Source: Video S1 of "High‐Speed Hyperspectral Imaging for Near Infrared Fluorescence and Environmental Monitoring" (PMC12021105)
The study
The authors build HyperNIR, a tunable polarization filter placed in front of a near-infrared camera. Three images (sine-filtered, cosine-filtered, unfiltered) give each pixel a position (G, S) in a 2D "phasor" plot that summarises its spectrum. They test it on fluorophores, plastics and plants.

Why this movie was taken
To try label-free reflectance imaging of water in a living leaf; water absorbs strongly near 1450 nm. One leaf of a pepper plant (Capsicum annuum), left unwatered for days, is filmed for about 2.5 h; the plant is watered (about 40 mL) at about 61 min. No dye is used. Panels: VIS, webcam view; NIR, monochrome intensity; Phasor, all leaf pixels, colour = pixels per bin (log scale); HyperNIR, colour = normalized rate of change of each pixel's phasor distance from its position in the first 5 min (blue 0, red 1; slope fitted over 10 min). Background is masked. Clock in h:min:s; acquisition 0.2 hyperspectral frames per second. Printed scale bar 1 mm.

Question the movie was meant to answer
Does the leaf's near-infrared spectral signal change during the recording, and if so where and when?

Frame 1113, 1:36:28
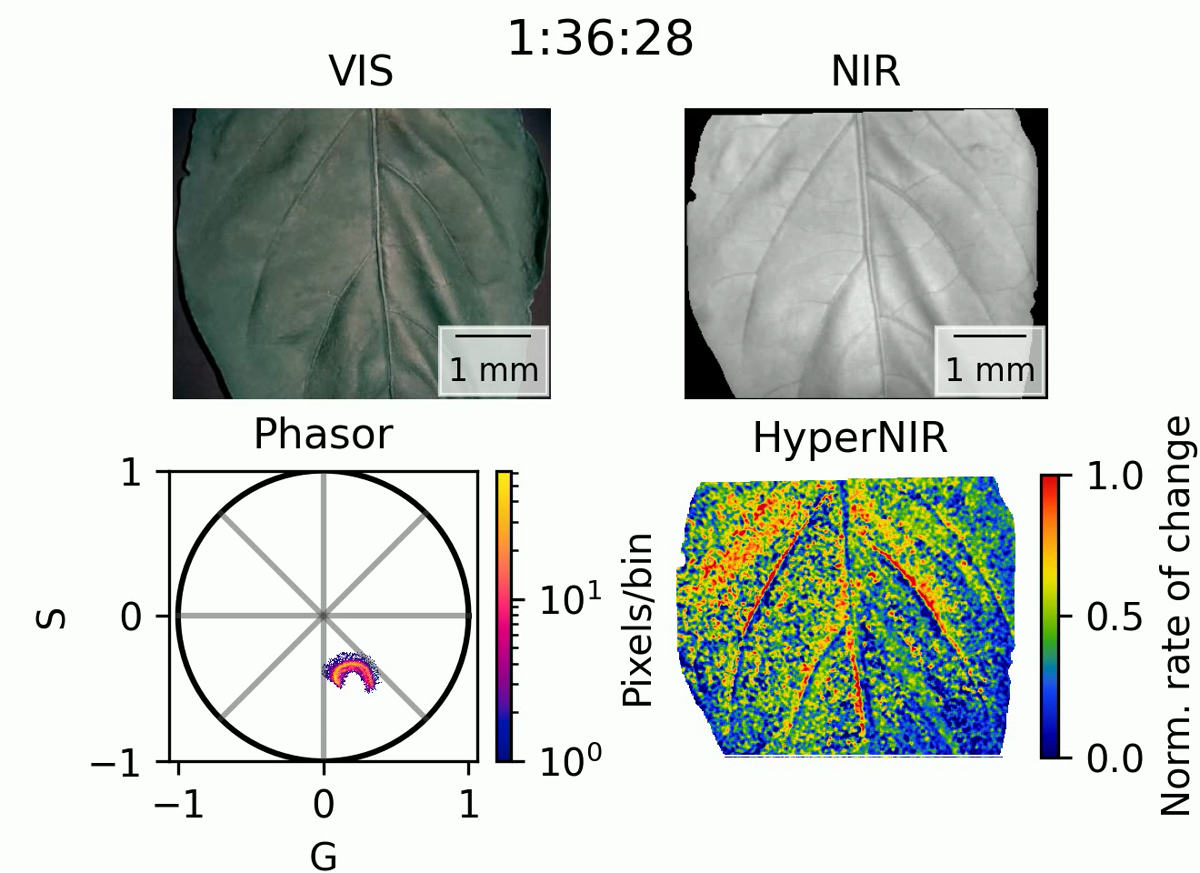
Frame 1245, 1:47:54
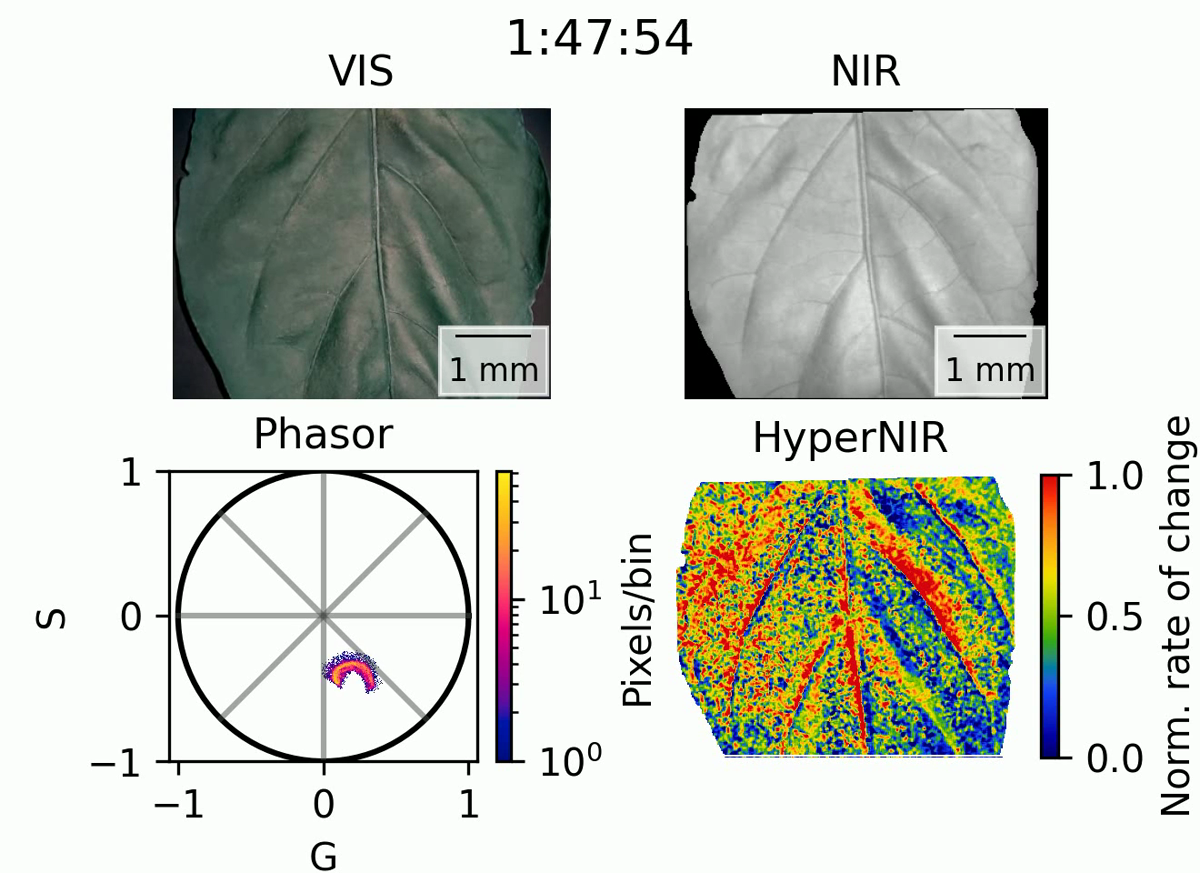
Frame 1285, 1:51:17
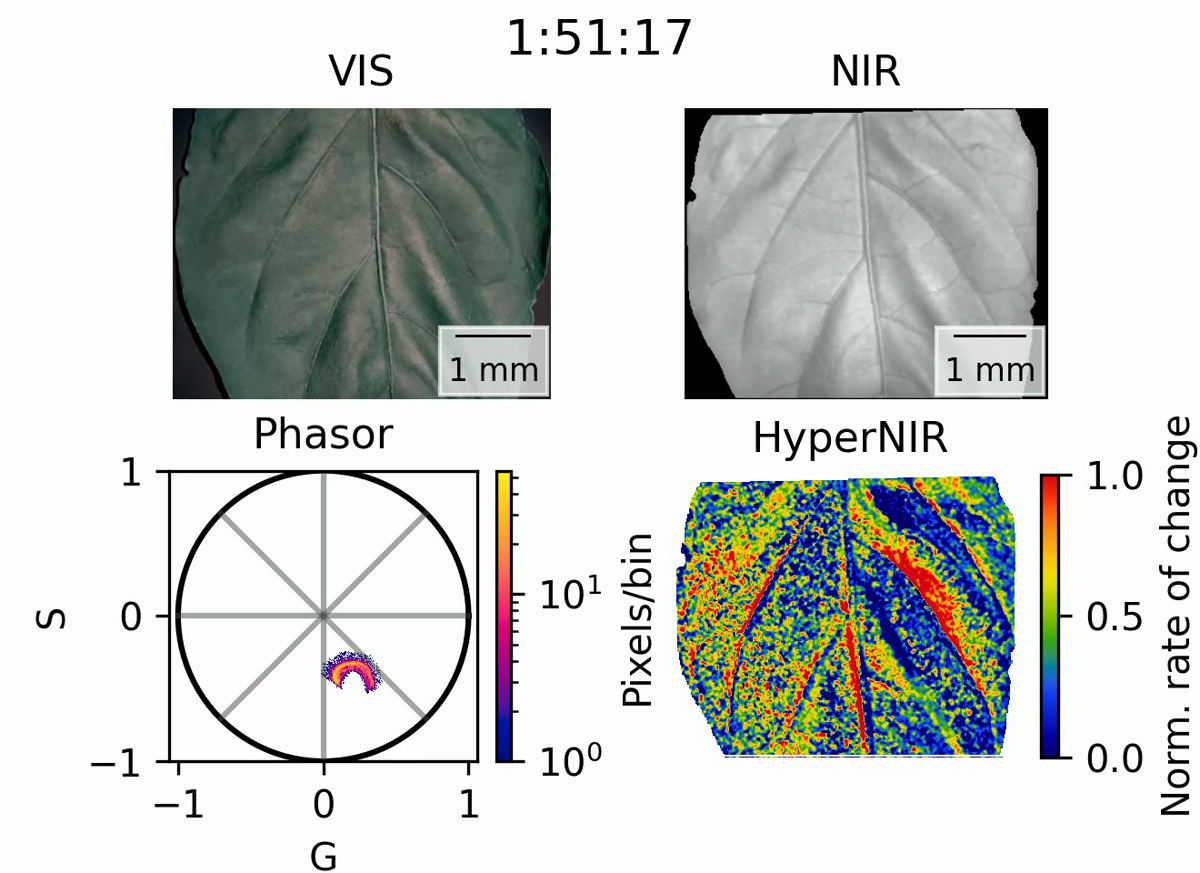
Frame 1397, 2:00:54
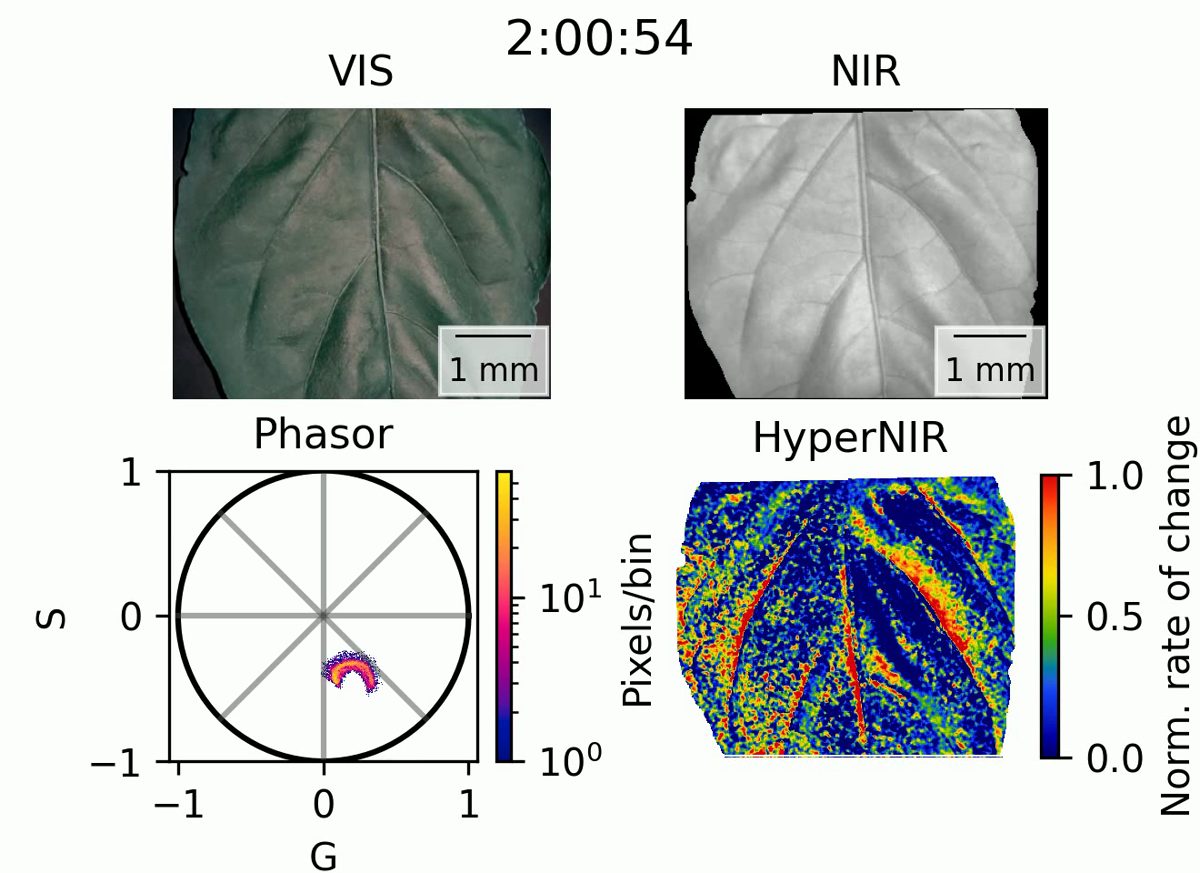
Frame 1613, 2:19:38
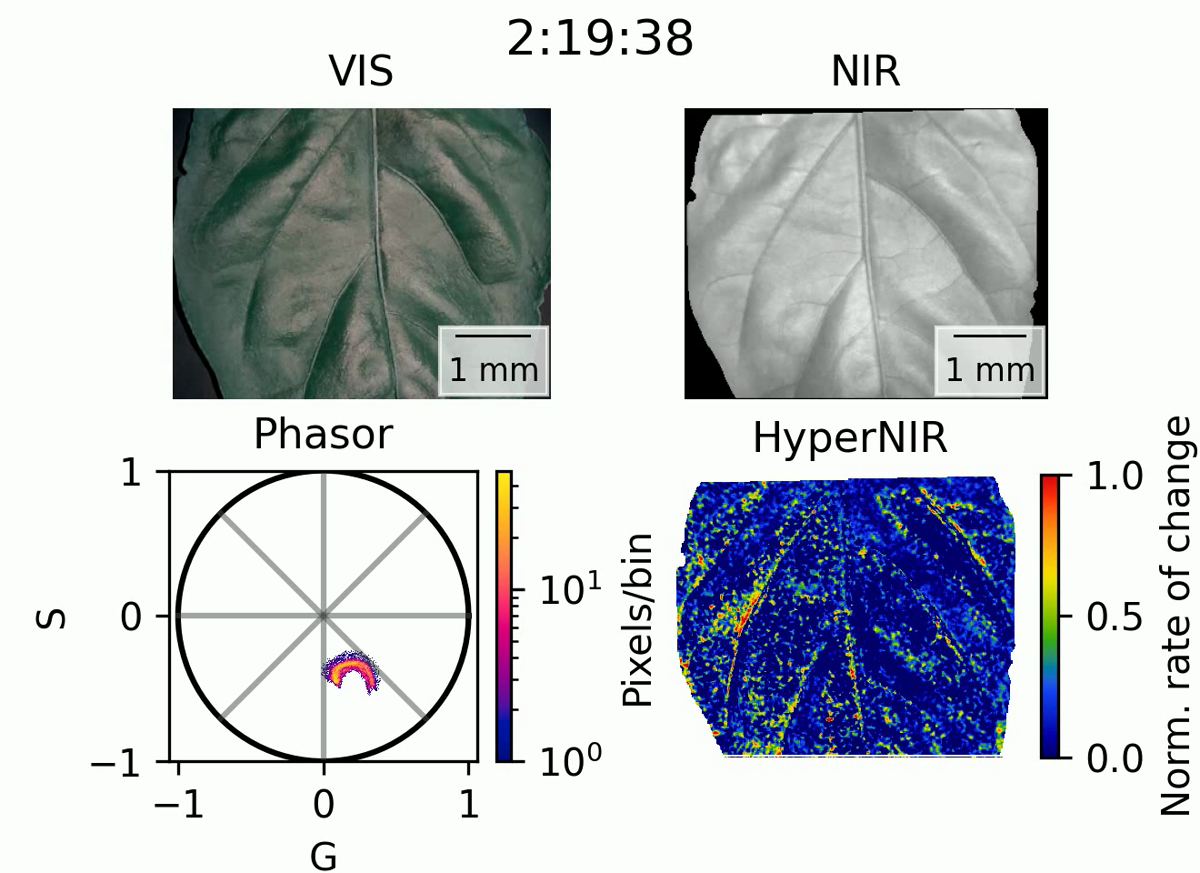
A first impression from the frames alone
Neighbouring bands along the veins change in opposite directions, as expected if swelling mesophyll buckles between stiff veins. Frames show a fast strip and near-zero bands side by side with sharp edges along veins. The notes record that the fast strip darkens in NIR while the band beside the midrib brightens past its original level. Water gain alone should darken both. Inference: mesophyll regaining turgor expands between less extensible veins, so the blade bends into ridges and the two flanks tilt oppositely relative to the lamp. Near-zero tissue is then changing in the hidden direction rather than finished refilling.

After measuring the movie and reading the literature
Rewatered leaf reshapes between veins, striping its map
In one thirsty pepper leaf that was watered, neighbouring strips between the veins tilted and turned brighter or darker, and the later stripes in the 'water change' map follow this shading and glare closely.

What could not be tested comes first: there is no height map, lamp reversal, flattened leaf, polarised view or stiffness measurement. That swelling tissue bends between stiff veins is therefore an inference.

What is seen is clear, in one leaf. After watering, neighbouring strips part company. The strip on the lateral vein falls to -17% in NIR; the lens between that vein and the midrib, after a small dip, climbs to +20%; a panel higher up also reverses. The dry hour stays within about 2%, and removing leaf motion leaves the signs unchanged. One correction: a crescent beside the midrib darkens, so not every band there brightens.

Water is an unlikely main cause of the opposite signs. A webcam, blind to the water band, agrees in sign in 20 of 20 measured patches, and brightening goes with redder, darkening with greener colour in 19 of 20. That fits gain and loss of surface gloss from the warm halogen lamp. The webcam views from the side opposite the lamp, so its larger changes are not evidence by themselves. The blade also stretches in projection by 1-3%. Reshaping is well supported; its mechanism has precedent in Ramonda leaves.

The useful consequence concerns the water map. HyperNIR lies above the leaf median in 8 of 8 darkening patches and below it in 11 of 12 brightening ones, and shifted maps do not reproduce the correlation. Gloss has not passed through wet tissue, so more of it should make the water dip look shallower: brightening flanks would seem to stop taking up water and darkening flanks to speed up. Figure S15 contains negative rates, but the colour scale starts at zero, so near-zero need not mean finished.

Several results limit this. Through time, HyperNIR follows darkening well in three regions (r 0.8-0.9) but poorly in the lens (0.30) and left interior (0.40). A general order of water first and relief second failed: NIR leads in 40 of 85 tiles, VIS in 31. Real uptake is still present, as Figure S11 shows. The dry drift looks like the later pattern reversed (r -0.65 to -0.80), but less so in VIS (-0.41), and lamp warm-up is possible.

Two other leaves in Figure S16 look alike by eye. The paper prints the relief without discussing shape or gloss. Angle and glare effects on leaf spectra are known, so this is a new case of a known problem. Cross-polarised imaging, a flattened leaf or a moved lamp would decide it.

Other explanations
1. Local water redistribution as the main cause of opposite signs: about 0.05. For: HyperNIR is the paper's water readout, and S11 shows reflectance falling with uptake. Against: VIS shares the sign in 20 of 20 patches with a gloss-like colour shift in 19. That VIS changes more is weak evidence, because the webcam sits oblique and opposite the lamp (S9) and may catch more gloss.
2. Uptake simply finishing sooner in near-zero bands: about 0.1 alone; may contribute everywhere. For: general decline after 2 h, and the upper panel starts and ends early. Against: B and that panel reverse in NIR as HyperNIR falls.
3. Pixel misregistration under a fixed mask: rejected for broad bands. A test of motion x edge strength against HyperNIR gives rho 0.08, so it does not explain the map overall; thin vein lines were not isolated.
4. Whole-leaf lift or rigid tilt alone: about 0.1. It may add stretch, but does not by itself give alternating vein-bounded bands.
5. Lamp, exposure or display scaling: rejected.
6. Chloroplast movement: unlikely, no reason for +20% NIR (established knowledge).

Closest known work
Nearest, opened in passages: PMC9824419. Tilting corn and soybean leaves changes hyperspectral reflectance and NDVI, corrected with 3D data. Same confound; no water band, no rewatering.
PMC6256057 (opened, passages): Ramonda leaves fold and unfold by passive shrinking and swelling, presumably set by waviness and guided by veins. Same proposed mechanics; extreme desiccation over days, no spectral imaging.
PMC10959007 (opened, passages): leaf glare carries the source spectrum and depends on angle; polarimetric correction in maize. Same optics; not water uptake.
PMC7706306 (opened, passages): optical flow of tomato wilting; whole-plant, not inter-vein relief.
PMC12021105 (opened): same movie; images show it, text reads it as water.
PMC8590316, PMC6111299, PMC13259459 (search openings only): leaf-water NIR imaging; geometry confounds.
Left as new: the link within one rewatered leaf between vein-bounded relief change and the stripes of a phasor water-rate map.

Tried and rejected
- General two-step order: equal thresholds give NIR first in 40, VIS first in 31, neither in 14 of 85 tiles. The earlier onsets used unequal thresholds (0.3% vs 1%) and are withdrawn.
- Motion as cause of broad bands; motion x edge strength vs HyperNIR rho 0.08.
- Old folds simply deepening: baseline shading vs change r 0.04 at 95 min, -0.25 at 147.
- 'Beside midrib = brightening': false for crescent C.
- Dry-drift anticorrelation: first test shared a baseline (-0.71); separate baselines -0.65 at 120 min, VIS -0.41.
- First HyperNIR-NIR correlation was NaN; fixed.
- Per-pixel signed phasor: not recoverable from the panels.
- VIS-NIR registration is affine and imperfect (r 0.67), so VIS band values are approximate.

